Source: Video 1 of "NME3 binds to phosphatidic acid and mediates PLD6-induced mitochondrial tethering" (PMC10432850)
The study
The authors ask how the lipid phosphatidic acid (PA) on the mitochondrial outer membrane influences mitochondrial behaviour, using cultured mammalian cells and purified proteins.

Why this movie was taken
It tests a light-controlled tool, optoPLD, a bacterial phospholipase D that makes PA from phosphatidylcholine. It is fused to CRY2 and mCherry; its partner CIBN carries a mitochondrial outer membrane targeting sequence, so blue light is intended to bring the enzyme to mitochondria. Live Cos-7 cells, spinning disc confocal. Left column: mitochondria stained with MitoTracker Deep Red (shown cyan). Middle: optoPLD (magenta). Right: merge. Top row: active enzyme (Opto-PLD). Bottom row: Opto-PLD*, taken to be the catalytically dead H170A control, though the label does not spell this out. Blue light (488 nm) is pulsed; the movie caption gives 90 s intervals, but a related figure legend says 2.5 min. The printed clock runs from 0 to 71 min. Scale bar 10 µm.

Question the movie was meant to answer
During blue-light pulses, where is the enzyme, and do the shape and arrangement of mitochondria change, or not, with active versus inactive enzyme?

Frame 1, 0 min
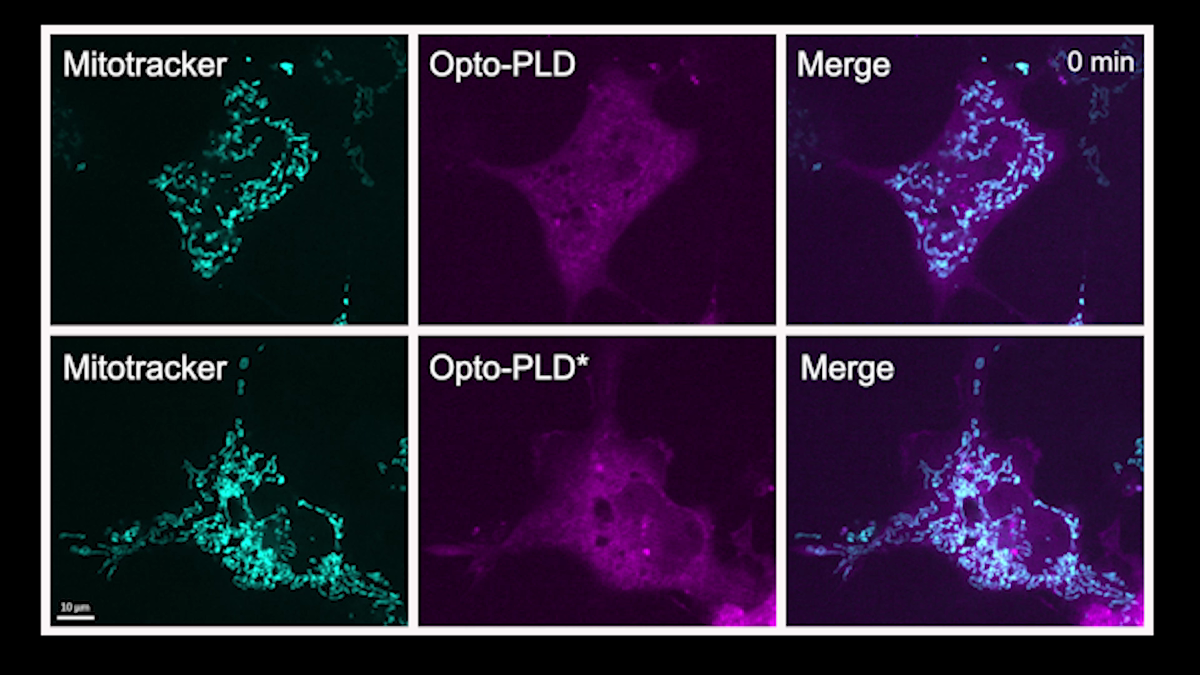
Each Cos-7 cell maintains a population of mitochondria whose shape depends on the balance of fission, fusion and transport along the cytoskeleton. In other work, phosphatidic acid on the outer membrane has been linked to both sides of that balance: it can promote fusion and can restrain the fission GTPase Drp1. Here the cells carry a phospholipase D that is meant to stay in the cytosol until blue light makes its CRY2 part bind CIBN on the outer membrane, where the active enzyme could convert phosphatidylcholine to PA. The presumed dead enzyme tests whether recruitment or light alone affects mitochondria.

At time zero most of both enzymes is diffuse, in the cytosol and over the probable nucleus, with a few bright puncta. A faint mitochondrial pattern is already present, though: in both cells mCherry over mitochondria is roughly 1.5 times that beside them, only partly explained by dye bleed-through. Some CRY2 has probably bound before or during the first exposure. Related recruited PLDs also made some lipid in the dark (PMC10979500), so the active cell may not start free of added PA.

The active-enzyme cell has separate short rods and tubules around a clear central area, probably the nucleus. The control's mitochondria are denser, more connected, and extend into its processes, so each cell must be compared with its own start. Bright MitoTracker suggests polarized mitochondria, and neighbours with little mCherry offer a rough control for light exposure.

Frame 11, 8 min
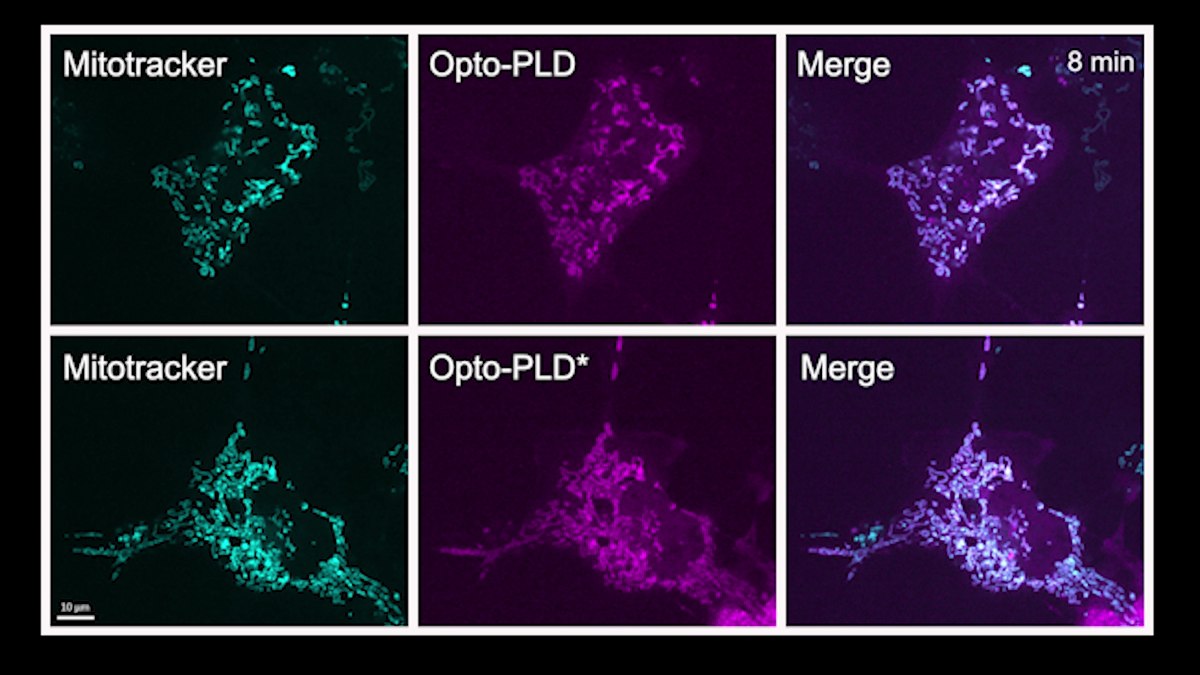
Most of both enzymes has left the cytosol for the mitochondria. By 2 min the diffuse mCherry at the active cell's mitochondria-free lower tip has fallen by more than half, and mCherry now traces the MitoTracker-stained tubules at about three times the level beside them, even on isolated mitochondria in the control cell's thin upper process; it stays there through 8 min. In other cells, CRY2 bound mitochondrial CIBN within 10 s and let go over about 5 min in the dark (PMC5309899), so repeated pulses probably keep re-exciting it and hold the enzyme in place. Much diffuse signal remains over each mitochondria-poor central area, as expected for a nuclear pool that CIBN cannot reach. Because the presumed dead enzyme moves just as readily, recruitment does not appear to need catalysis. A nearby cell with little mCherry shows no comparable gain.

Mitochondrial shape responds less clearly. In the active-enzyme cell, tubules shift and some near one edge lie in closer, apparently linked groups by 8 min, but separate short rods remain elsewhere. The control network largely keeps its form. Early fusion or clustering is possible, but ordinary movement could explain this. The movie shows where the enzyme is, not whether PA is accumulating.

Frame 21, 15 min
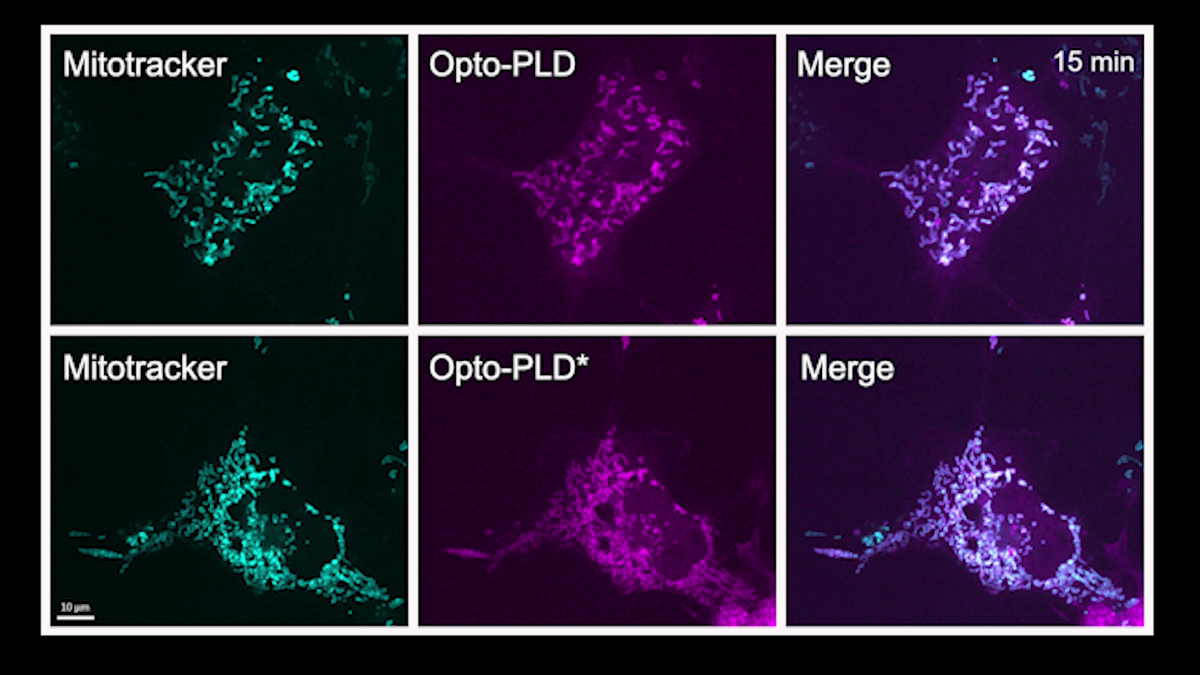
Both enzymes remain bound to mitochondria through 15 min, so the active phospholipase D has had many minutes at the outer membrane in which it could make PA. A few mitochondria beside the control cell's left process still carry almost no mCherry. They probably belong to a neighbouring cell that expresses little of the tool.

In the active-enzyme cell, the mitochondria keep rearranging. The linked group along one edge at 8 min has resolved into separate short rods by 15 min, so it was probably transient contact or crowding rather than stable fusion. On the opposite side, the many small rods and rings give way to fewer, coarser, curved pieces, and a compact bright clump sits at the cell's lower tip. Local fusion, or mitochondria sticking side by side, could do this, but so could movement in and out of focus.

The control's mitochondria stay dense in the cell body and left process, but the isolated ones in its thin upper process travel outward. The nearer one moves several micrometres and joins the next between 8 and 11 min, and by 15 min only one group remains, at the edge of the field. Transport along microtubules or stretching of the thinning process could carry them; either way, mitochondria relocate without an active enzyme. Any effect of the active enzyme is still modest.

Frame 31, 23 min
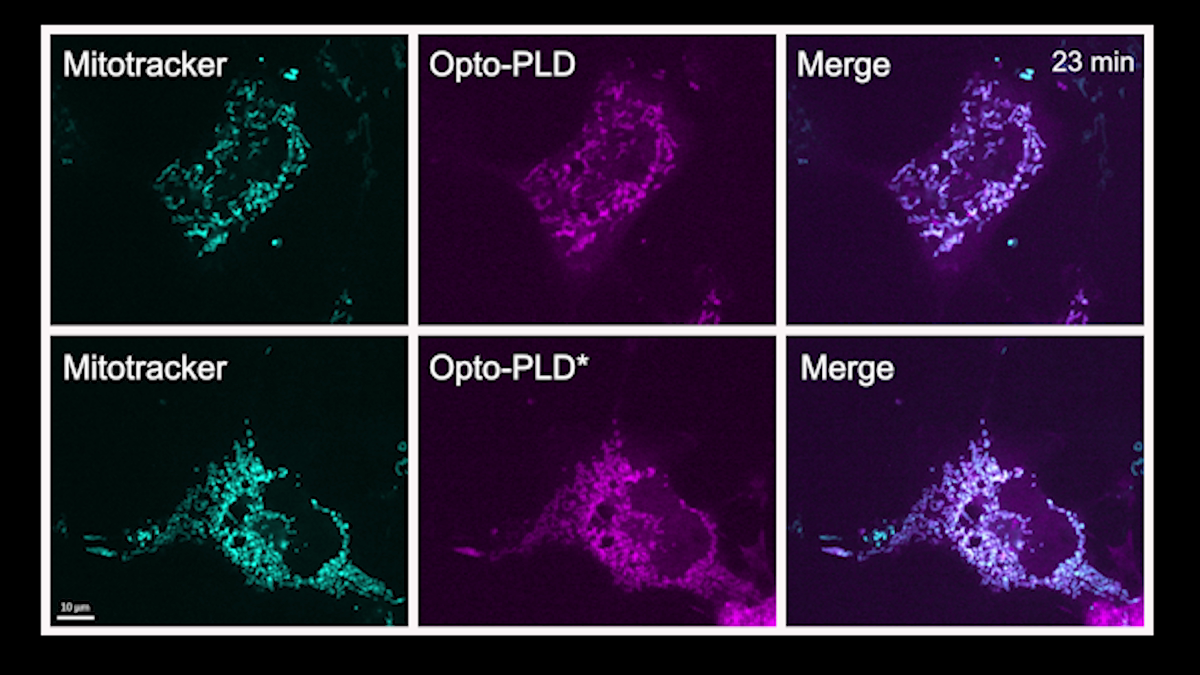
With both enzymes still on the outer membrane, the active-enzyme cell's mitochondria are changing their arrangement more than their length. Between 17 and 23 min, rods along one side of its clear, probably nuclear area draw into a nearly continuous, crowded band, and the mitochondria at the cell's outer corners withdraw. The cell itself does not shrink with them: its mCherry outline keeps an area near 1,900 square micrometres, and cytoplasm free of mitochondria opens at the lower tip. Inward transport or mitochondria adhering to one another could do this; retraction of the cell edge cannot explain it. Many pieces remain short, so the crowding is not good evidence of fusion. The compact clump at the lower tip had loosened by about 19 min, so it was transient too.

The control's upper process has lost its last visible mitochondria past the edge of the field by 23 min. The rest stay dense around the clear area and in the left process, but many look shorter and more bead-like. Some fragmentation, perhaps from repeated illumination, is possible, though a small focus shift could look similar. A neighbour in the active-enzyme field, with no visible mCherry, still has long, thin mitochondrial threads. A difference caused by catalysis, and hence probably by PA, is therefore still not established.

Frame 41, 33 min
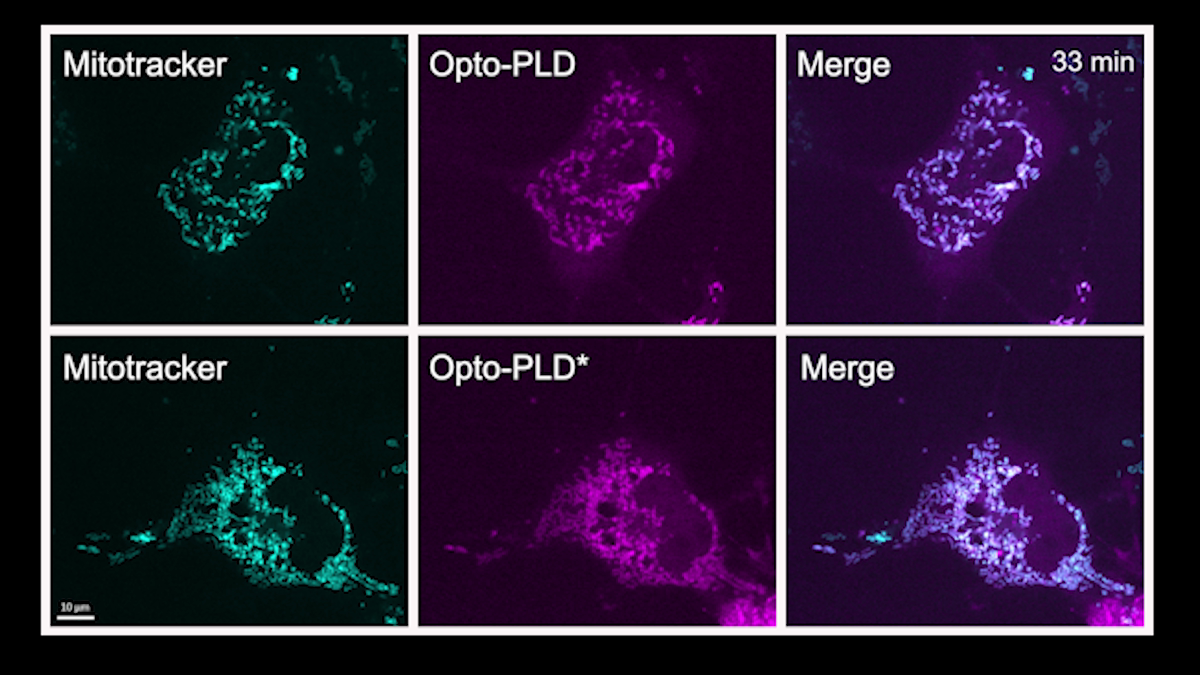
The active-enzyme cell is now gathering some mitochondria into an arc beside its clear, probably nuclear area. Separate rods still line one side at 29 min, but by 31 min they begin to merge into thicker, brighter pieces, and by 33 min they form a nearly continuous arc with a coarse junction at its lower end. The 29 min image is dimmer and softer, so better focus explains part of the thickening. Below the arc, short rods fill cytoplasm that was sparser at 23 min, and the population's outline rounds up. mCherry haze still marks cytoplasm beyond the lowest mitochondria and now also along the opposite edge, so they are withdrawing within a cell that keeps its size. Adhesion or fusion could build the arc, but nearby rods are still short and separate, so general elongation is not evident.

The control, its enzyme also still bound, keeps mitochondria in its left process, where they become fewer and more compact, while its upper process stays empty. It shows no comparable arc; its own nuclear rim stays thin and beaded. In the active-enzyme field, however, the neighbour without visible mCherry changes too: its long threads at 23 min have become compact tangles by 33 min. Light, focus or ordinary movement can therefore bunch mitochondria without detectable enzyme. The two labelled cells are beginning to diverge, as PA-driven clustering would predict, but one cell of each cannot establish the cause.

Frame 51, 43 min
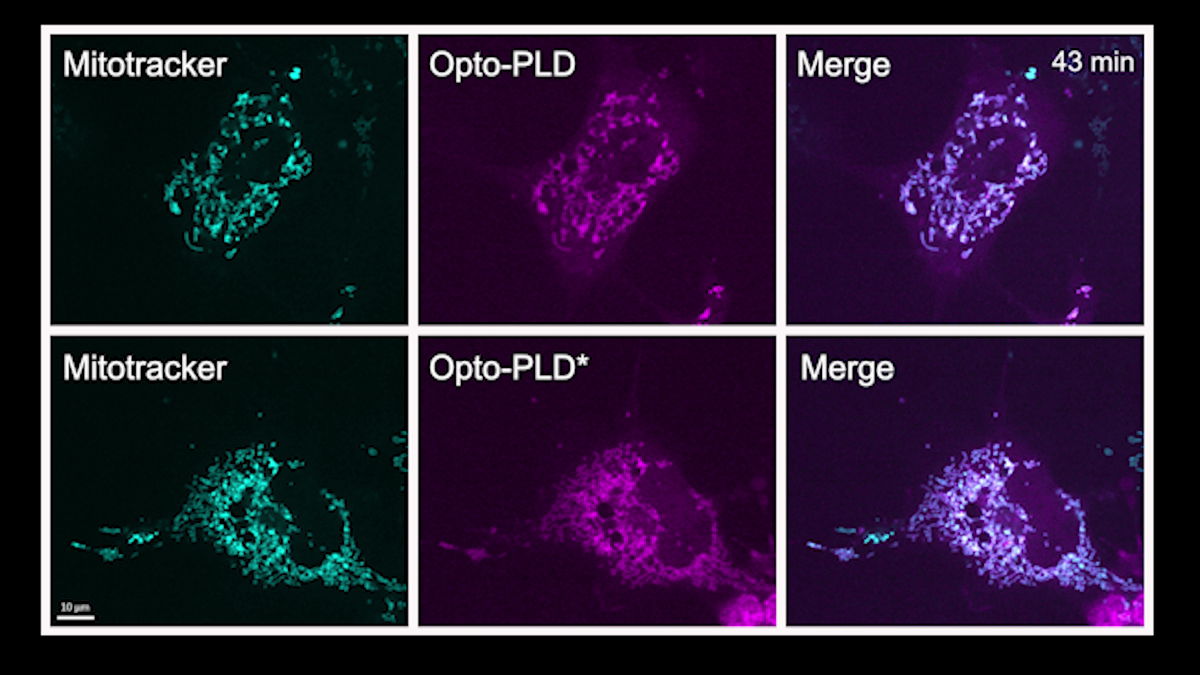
The active-enzyme cell keeps its mitochondria gathered around the probable nucleus, but as a shifting crowd rather than a fused network. The near-continuous arc seen at 33 min persists through about 37 min, then loosens. By 43 min its coarse lower junction is gone, and short, thick pieces bunch along that side, so contact or adhesion explains the arc better than stable fusion. Meanwhile more rods line the upper nuclear rim, and the bright group at the cell's lower tip thins to a few separate, curved pieces, with mCherry haze still beyond them. The lowest mitochondria sit no farther in than at 33 min, yet the population as a whole is more compact, its spread about 12% below its start while the cell keeps its area. Transport toward the cell centre or sticking together could do this.

The control's mitochondria, with their enzyme still bound, look finer and more granular by 43 min. They stay dense in the cell body and hold the left process only as a few short clumps; the upper process remains empty. The spread within its cell body has also fallen, by about 5%, so some drift inward does not need catalysis. The stronger compaction in the active cell is consistent with a catalytic, probably PA-dependent, effect, but PA itself remains unseen.

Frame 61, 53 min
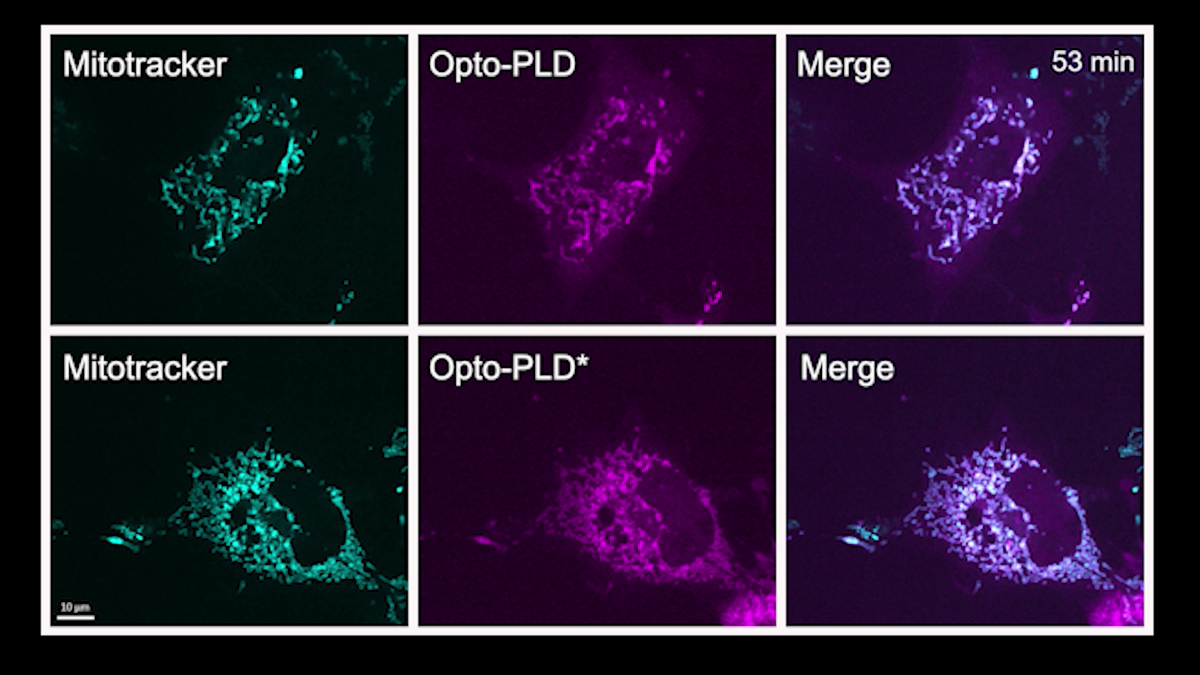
The active-enzyme cell now shows its best hint so far of mitochondria joining, though only locally. From about 49 min, the pieces along one side of the probable nucleus draw into a band, and by 53 min they form a bright, thick wedge there. Below the nucleus, the short, thick pieces of 43 min give way to longer, winding and apparently branched tubules. Fusion outpacing fission would do this and would fit PA's reported restraint of Drp1, but mitochondria lying end to end or turning into the focal plane could look the same. The upper rim becomes patchier, so the gathering is uneven and still shifting.

The control's mitochondria, with their enzyme still bound, also regain clearer short tubules and loops, some pointing outward at the edge. Their granular look at 43 min was therefore reversible, or partly a focus effect, and tubule shape alone does not separate the two cells. The control's population remains broadly spread, although the few mitochondria in its thin process become more compact. Arrangement still distinguishes the cells better than length.

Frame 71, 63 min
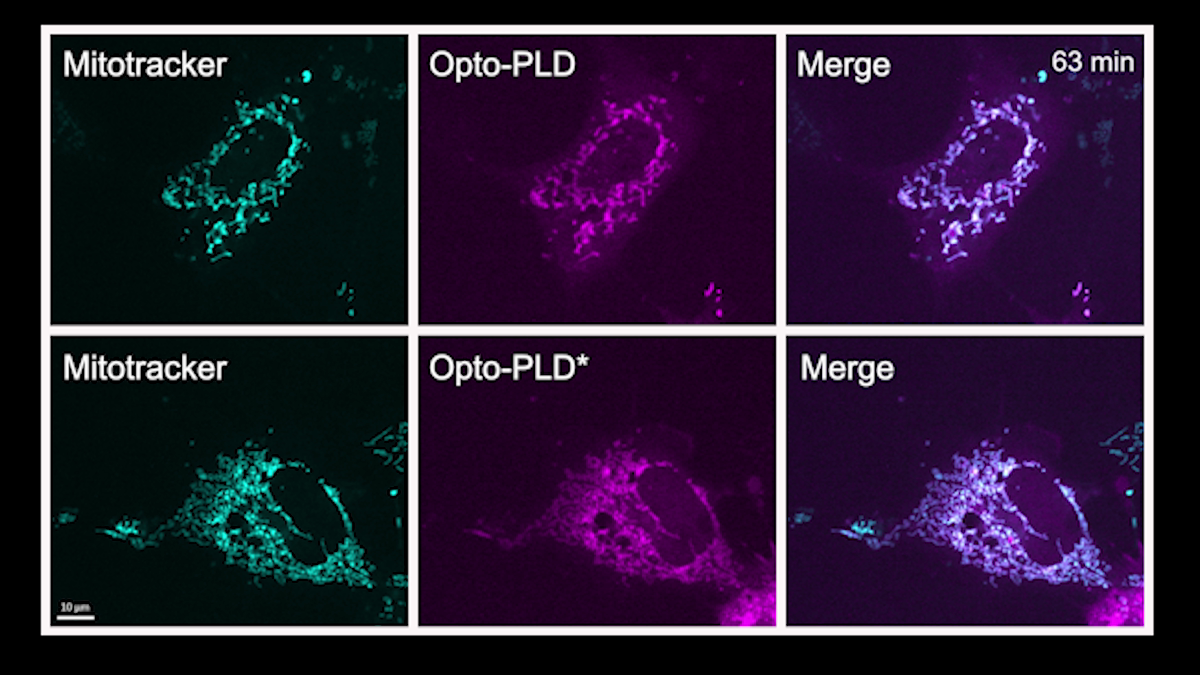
The active-enzyme cell now packs its mitochondria into an almost complete ring around the probable nucleus, the clearest perinuclear gathering so far. The joining suggested at 53 min did not last: by 57 min the bright wedge and the winding tubules below it had given way to short, thick pieces, which argues against stable fusion. The ring then appears by 59 min and tightens through 63 min, filling the patchy upper rim and the bare side opposite the wedge. Below it, the rods bunch into coarse clumps with gaps between them. Adhesion or local movement fits this better than elongation, but the ring's quick appearance, as pieces overlying the nucleus disappear, suggests that a focus shift also helps reveal it. The population's overall spread does not shrink further in these ten minutes, so the ring is a rearrangement of an already compacted crowd.

The control, its enzyme still bound, keeps a dense, finely divided population on one side of its nucleus, but its nuclear edge becomes better lined too. A thin line of mitochondria lengthens along the nucleus's inner side by 63 min, joining the one already along the outer edge. Perinuclear lining therefore appears with either enzyme. The ring is coarser and more complete in the active-enzyme cell, but it does not by itself strengthen the case for a catalytic effect.

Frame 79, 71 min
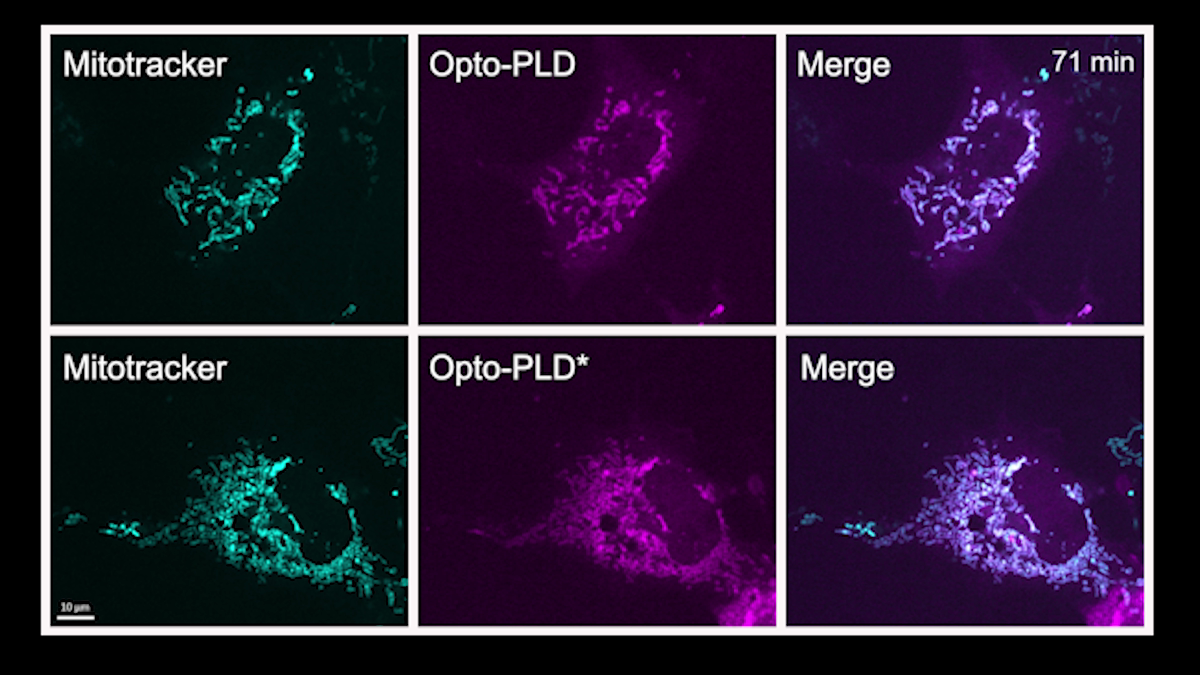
The active-enzyme cell loosens its perinuclear ring while keeping its mitochondria mostly close to the probable nucleus. The ring is still nearly complete at 65 min, thins along its upper rim by 67 min, and by 71 min has opened on one side, leaving a thick band opposite. Below, the coarse clumps separate into short, thick rods and curved pieces, so contact or reversible adhesion explains them better than stable fusion.

The control's own nuclear rim also becomes patchier. What persists is a difference of degree. In the active-enzyme cell the mitochondria's spread ends about 14% below its start, leaving broad mitochondria-free margins in a cell of nearly unchanged area. In the control's cell body it ends 6 to 9% lower, and the population still lies dense out to the left margin and along the base of the left process.

Both enzymes remain on mitochondria to the end, so recruitment is clear and does not seem to need catalysis. Stronger gathering without lasting elongation fits a catalytic, probably PA-dependent, effect, but the control drifts the same way, and one cell of each, with different starting networks and no PA readout, cannot establish it.

